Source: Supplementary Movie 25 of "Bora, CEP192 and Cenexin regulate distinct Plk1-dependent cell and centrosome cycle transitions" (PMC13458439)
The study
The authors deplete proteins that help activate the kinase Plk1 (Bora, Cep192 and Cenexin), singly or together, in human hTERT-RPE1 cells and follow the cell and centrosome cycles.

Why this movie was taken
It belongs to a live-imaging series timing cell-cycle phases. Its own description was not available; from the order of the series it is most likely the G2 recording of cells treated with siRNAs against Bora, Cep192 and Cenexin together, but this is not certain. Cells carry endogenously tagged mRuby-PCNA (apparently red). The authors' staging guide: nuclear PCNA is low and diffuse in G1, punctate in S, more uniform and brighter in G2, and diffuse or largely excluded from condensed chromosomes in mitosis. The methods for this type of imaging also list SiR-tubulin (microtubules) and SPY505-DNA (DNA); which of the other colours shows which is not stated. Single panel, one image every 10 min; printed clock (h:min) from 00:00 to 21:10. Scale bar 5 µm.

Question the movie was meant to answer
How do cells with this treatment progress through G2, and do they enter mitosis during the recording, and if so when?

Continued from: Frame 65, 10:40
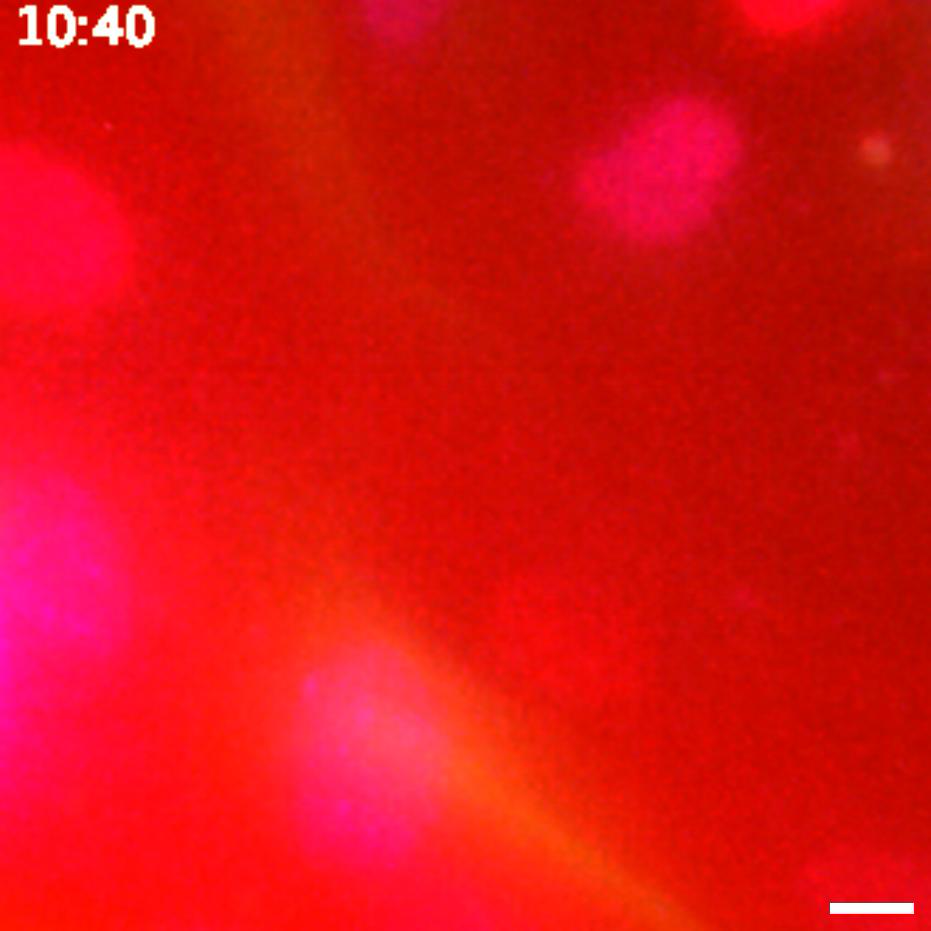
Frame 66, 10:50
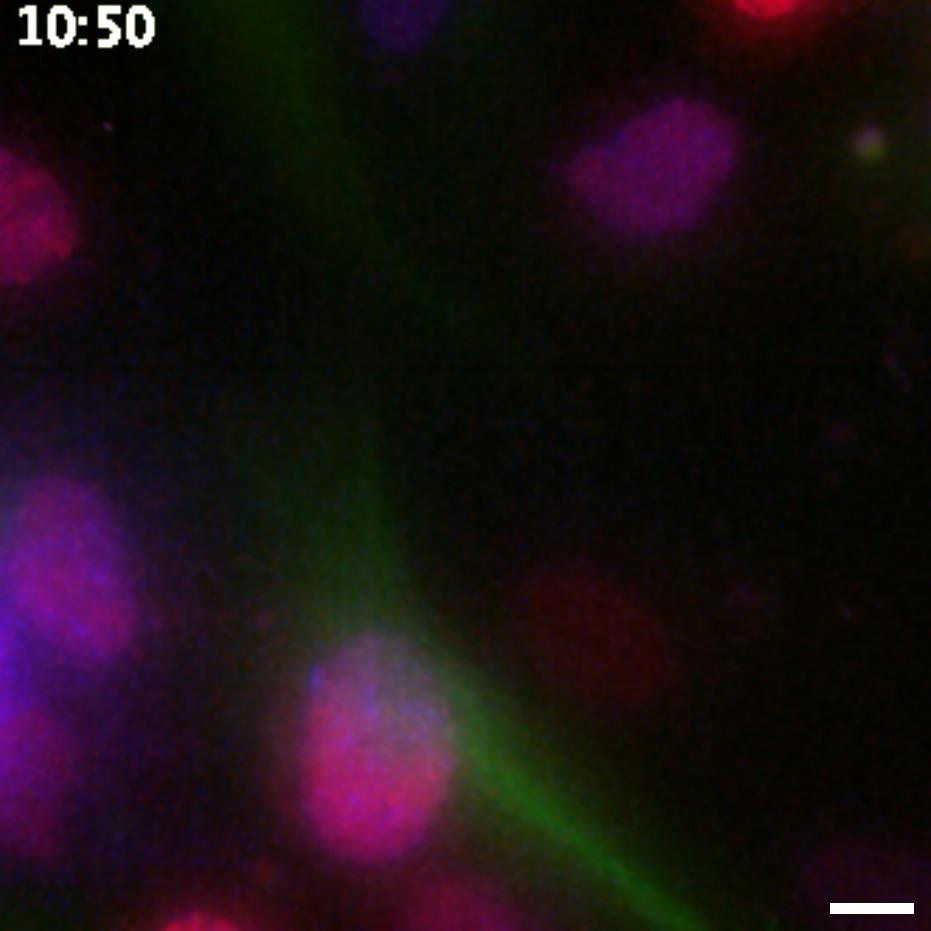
The tracked cell is still in G2, now 10 h 20 min to 10 h 40 min after its last replication foci disappeared. Its nucleus is smooth-edged and PCNA-rich, and the probable microtubule bundle still runs past it into the long process, so the envelope is intact and the cell has not rounded. The field-wide haze has gone within one frame, confirming that it was an imaging fault and not PCNA release at mitotic entry.

With contrast restored, this nucleus's rim spot and inner specks stand out in the other nuclear signal, probably DNA, without matching PCNA foci. They are therefore likely compact chromatin, and the cell has not visibly resumed replication. The specks in the oval nucleus beside the saturated cell's last position are probably chromatin too. That is not the oval nucleus I suggested at 10:30 might be approaching S; that one is now leaving the field.

The cell leaving the field has moved roughly another 3 µm outward, although the earlier glare may exaggerate this; its nucleus is undivided as far as it can be seen.

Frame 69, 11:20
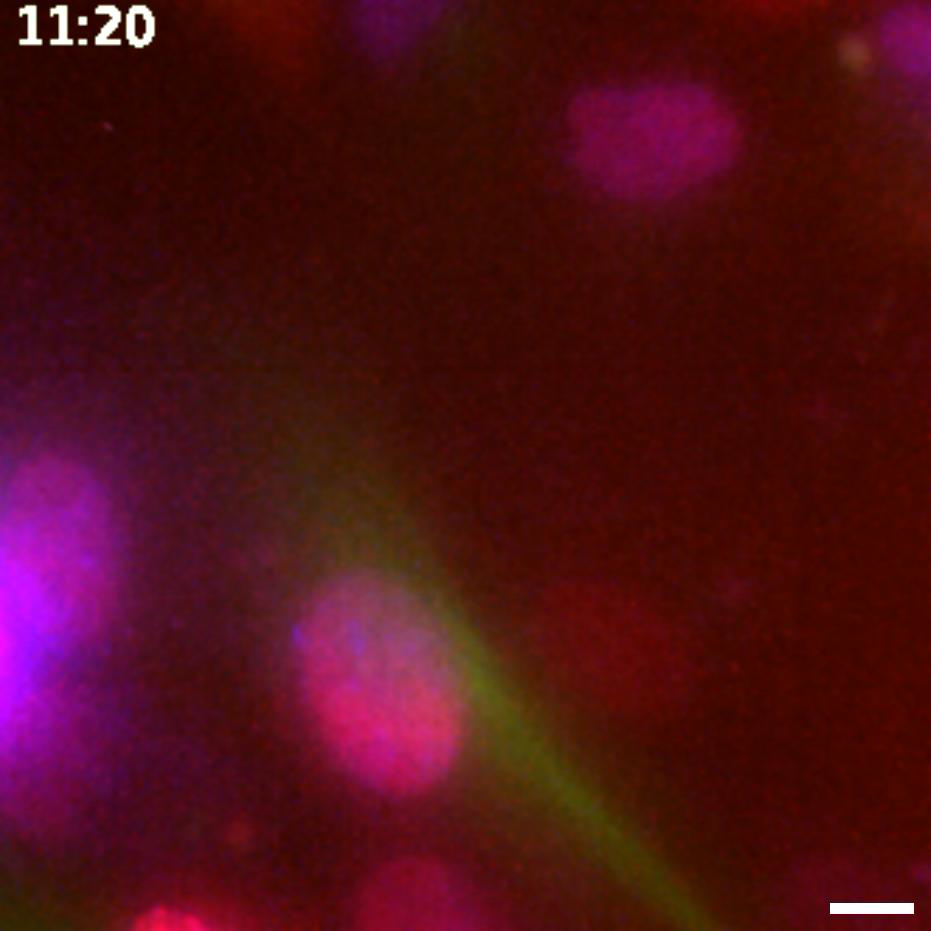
The tracked cell is still in G2, now 10 h 50 min to 11 h 10 min after its last replication foci disappeared, but its nucleus is moving again. The nucleus travels almost 4 µm away from the long process, mostly after 11:00, and turns by roughly 15–20°, carrying its rim spot with it. Nearby nuclei move less or in other directions, so this is not just field drift. The probable microtubule array straightens along the nuclear flank as the nucleus lines up with it, which suggests motors and actin pulling it along an interphase array. With the nucleus intact and the cell still elongated, the block appears to hold back mitotic entry, not motility.

A very bright body re-enters beside the oval nucleus from 11:10, probably the saturated cell passing by. It casts glare over that nucleus, whose outline stays intact, so the local brightening is not chromatin condensing. The field-wide PCNA-channel haze at 11:20 is again an imaging fault.

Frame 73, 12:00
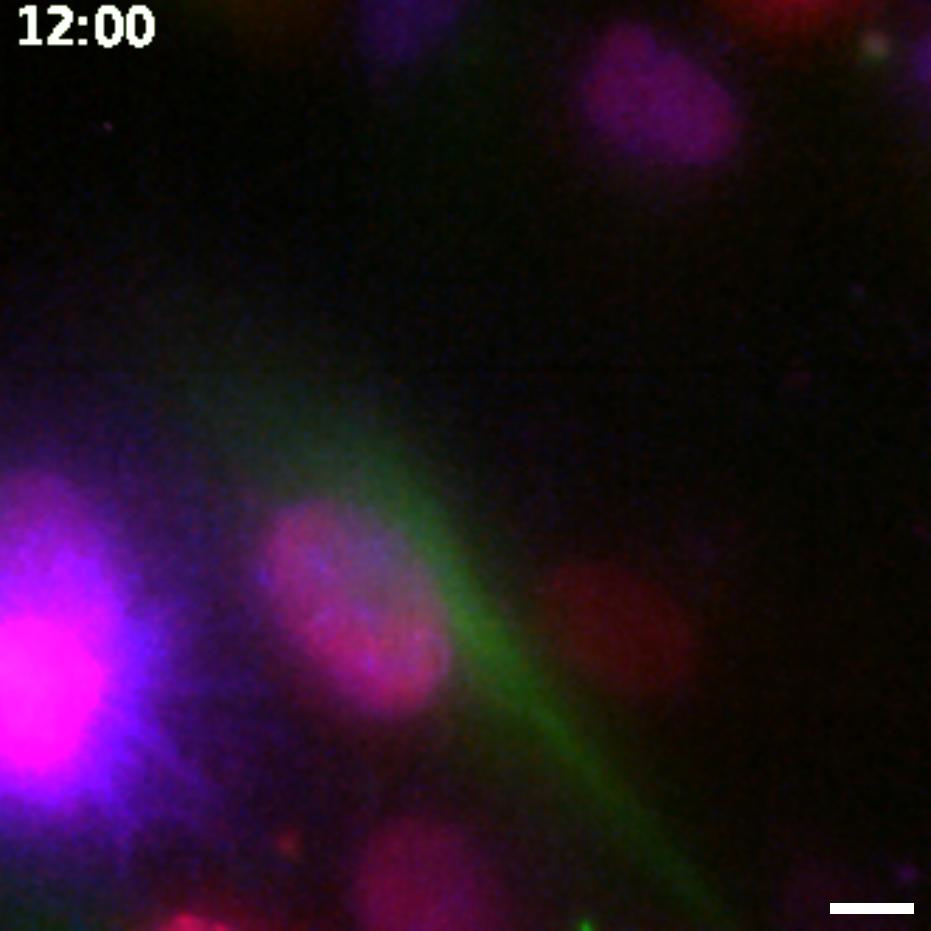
The tracked cell is still in G2, 11 h 30 min to 11 h 50 min after its last replication foci disappeared, and it is migrating rather than preparing to divide. Its nucleus moves about 5 µm along the probable microtubule bundle at a fairly steady pace and tilts further into line with it, while the faint nucleus beside it hardly moves. The array fans out ahead of the nucleus and the thin process lies behind, so the process that led the cell early on probably now trails as a tail, after a polarity reversal. The nucleus stays intact, without clear PCNA foci, so the cell shows neither mitotic entry nor resumed replication.

The saturated cell moves back into view over the oval nucleus, and by 12:00 fine fibres radiate from it, adding to the projection seen around 07:40. They are probably retraction fibres, which both a rounded and a dying cell can leave. Glare hides any chromosomes, so prolonged mitotic arrest remains possible.

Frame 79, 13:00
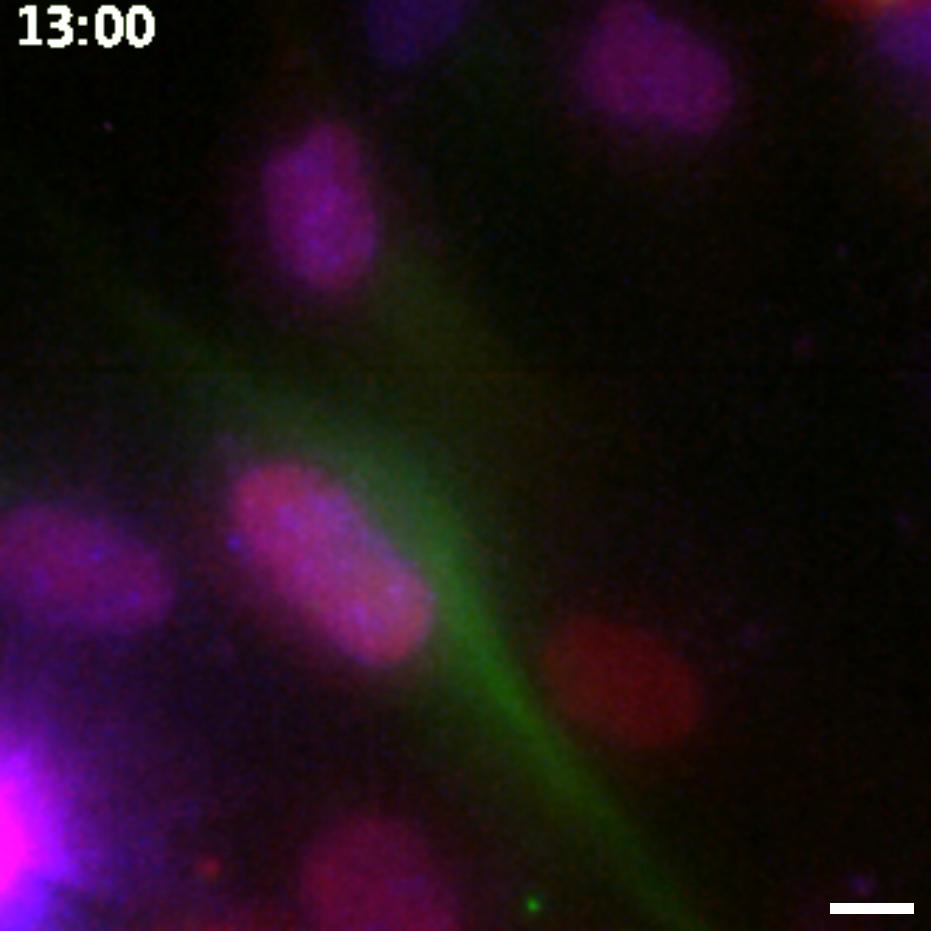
The tracked cell is still in G2, 12 h 30 min to 12 h 50 min after its last replication foci disappeared, with a migrating cell's shape. Its nucleus pauses until about 12:40, then advances and narrows, while the probable microtubule array extends into a thinner leading process. The array probably forms first and the nucleus follows, squeezed along it. The PCNA-rich nucleus stays intact without foci, so neither mitosis nor resumed replication has begun. The spot I called part of its rim now sits just outside the nuclear edge, so it may be a micronucleus or debris.

A second cell migrates in, its faint process arriving about 20 min before its smooth, undivided nucleus, which then travels roughly 4 µm every 10 min.

The saturated cell reverses direction, moves about 7 µm between 12:30 and 12:40, and briefly shows a projection. This mobility argues against a spread-anchored mitotic arrest, though not decisively. It uncovers the oval nucleus, which is intact and in interphase, with specks but no condensed chromosomes.

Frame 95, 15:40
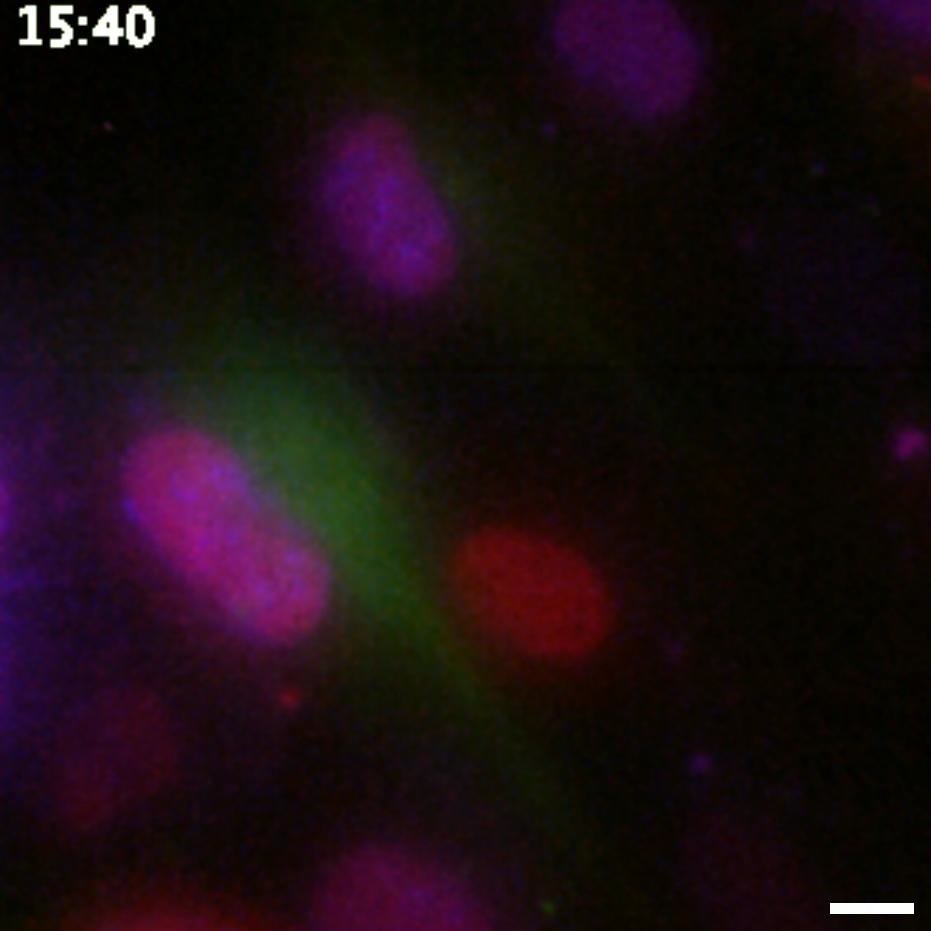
The tracked cell is still in G2, 15 h 10 min to 15 h 30 min after its last replication foci disappeared, four to five times the usual RPE1 length. Its PCNA-rich nucleus is intact and shows no lasting foci, so the cell has entered neither mitosis nor another S phase. The nucleus slips slightly back toward the tail until 13:50, then travels about 7 µm away from it. Meanwhile the thin leading process gives way to a broad microtubule fan and the tail fades, probably through retraction or a focus change. The rim spot travels with the nucleus, which favours chromatin or a micronucleus over loose debris.

The faint, PCNA-only nucleus brightens gradually relative to the tracked one but stays smooth. That cell may be building up PCNA in late G1, although its crisper outline suggests focus contributes; without foci it is not visibly in S.

The recently arrived cell reverses after 13:50, undivided. The saturated cell and the oval nucleus leave view, their fates unresolved.

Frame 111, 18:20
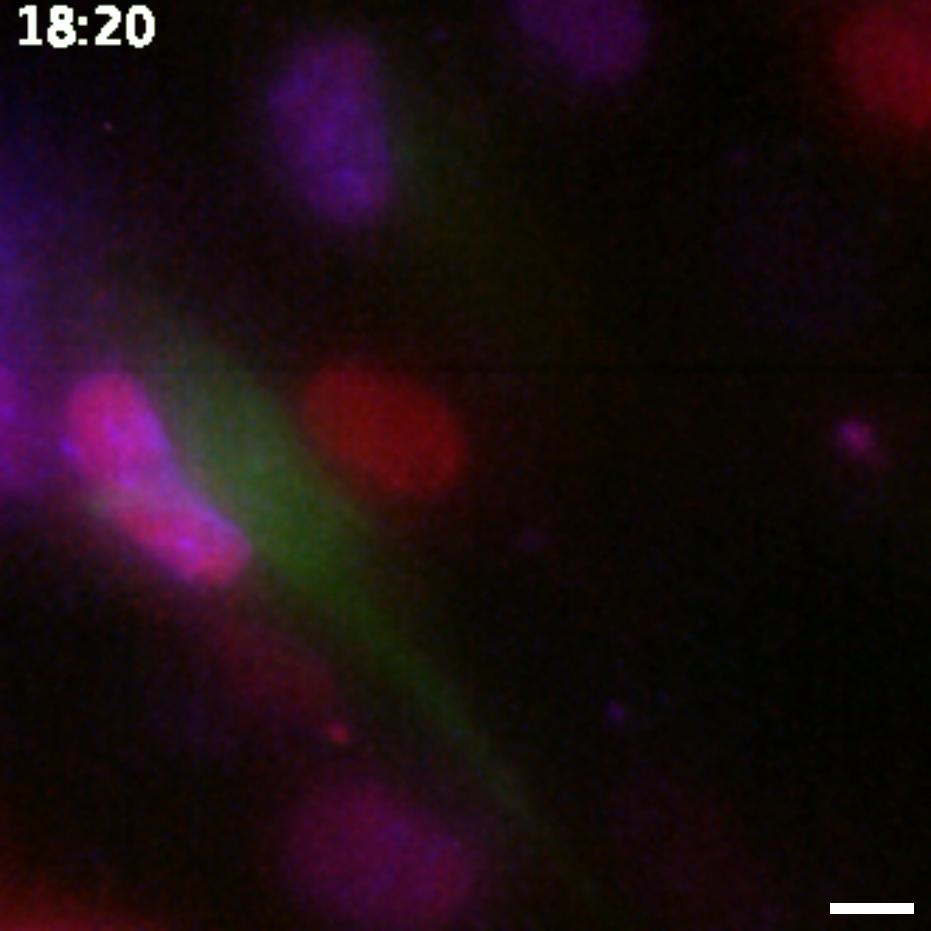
The tracked cell is still in G2, now 17 h 50 min to 18 h 10 min after its last replication foci disappeared, but its nucleus is being bent. A shallow hollow on the flank facing the probable microtubule array appears by about 16:30 and deepens until the nucleus is narrow-waisted and kinked. A single microtubule focus, probably the centrosome, reaches the opposite flank at the waist by 17:30, and from 17:50 a bundle runs from the main array across the waist to this focus. The bundle therefore probably presses on the nucleus there, with actin perhaps helping. This is not division: the waist forms over nearly two hours, PCNA stays nuclear in both halves, and no condensed chromosomes or spindle appear. A folded or tilted nucleus could look similar.

The cell's fan narrows again and its thin tail returns. Its roughly 5 µm shift is shared by neighbours, so it shows little migration. The PCNA-only cell moves much farther, toward this array, its nucleus smooth and not visibly in S. The saturated body returns briefly at 17:50 with radiating fibres, its fate still unresolved.

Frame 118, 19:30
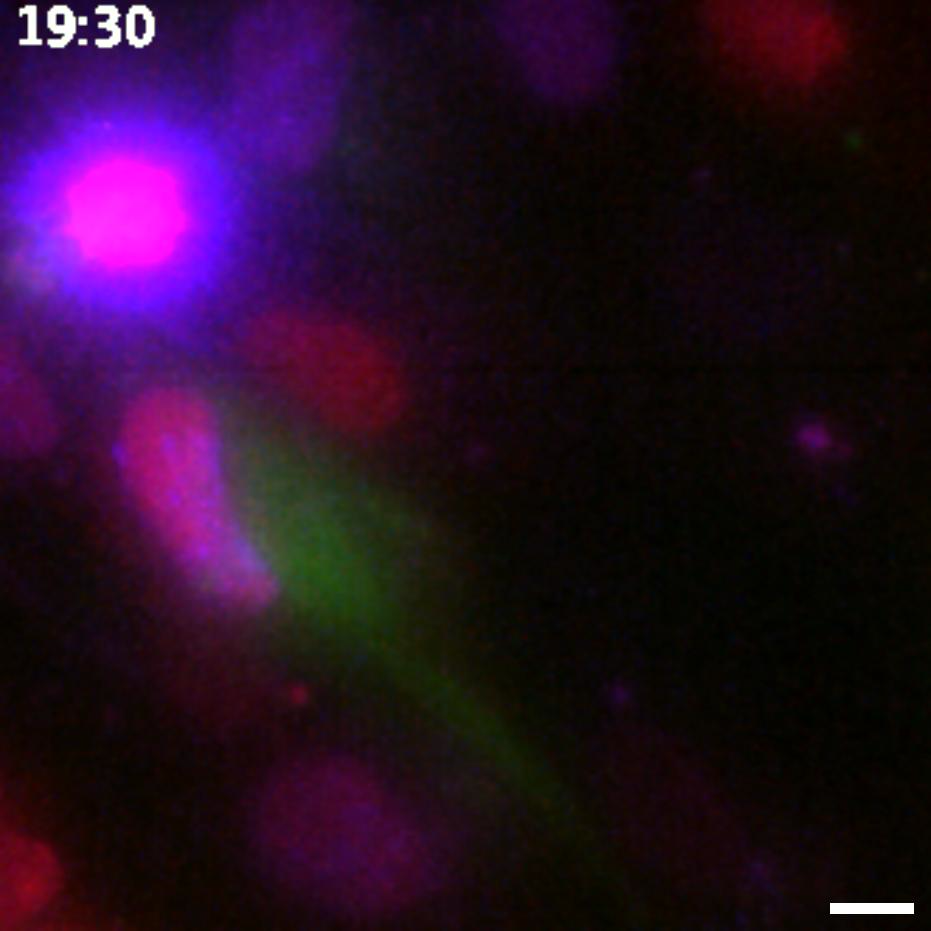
The tracked cell is still in G2, now 19 h to 19 h 20 min after its last replication foci disappeared, and its bent nucleus is relaxing. The sharp waist softens by about 19:00 into a smooth bean-shaped curve as the crossing microtubule bundle disappears and its focus, probably the centrosome, slides along the nucleus to the end nearest the thin process. A kink that eases while PCNA stays nuclear confirms it was not division, and its easing as the bundle goes fits pressure from that bundle, though rotation of a folded nucleus remains possible.

The cell is probably reversing polarity again: the focus shifts toward the thin process by about 18:50, and then, while most neighbours drift one way, the nucleus moves about 2.5 µm the other way, toward that process. The microtubule array withdraws from the opposite end and broadens at the base of the process. A block this long with continued remodelling fits failure to activate Cdk1 rather than general decline, but checkpoint arrest remains possible.

The saturated cell slides in from 19:00, trailing fibres at first, compact and undivided; its mobility again argues against anchored mitotic arrest. The PCNA-only nucleus stays smooth.

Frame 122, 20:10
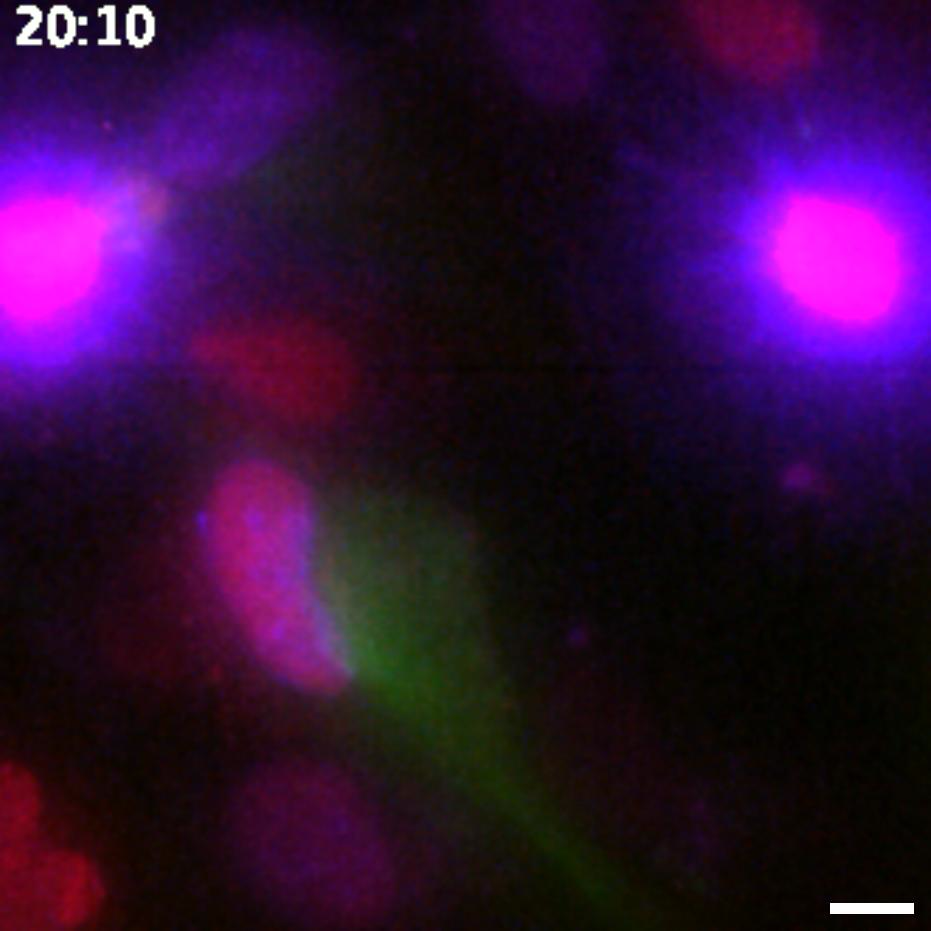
The tracked cell is still in G2, now 19 h 40 min to 20 h after its last replication foci disappeared, and it has completed its polarity reversal. Its nucleus travels about 6–7 µm toward the thin process while the PCNA-only nucleus beside it drifts about 3 µm the other way. The probable microtubule signal strengthens at the base of this process, so the former tail now probably leads. The nucleus stays bean-shaped, intact and rich in PCNA.

A second saturated body appears by 19:40 where no comparable cell was visible, so it probably drifted in loosely attached rather than rounding up there. It moves about 11 µm, then slows as fine projections show by 20:00, perhaps gripping the substrate. The first swings a small attached protrusion about halfway round, as if rolling. Loose, dying cells fit best, though detached mitotic cells are possible. With two present, my earlier reappearances of "the saturated cell" may have been different cells.

A lobed, PCNA-rich nucleus enters the field; faulty earlier division or overlapping cells could explain it.

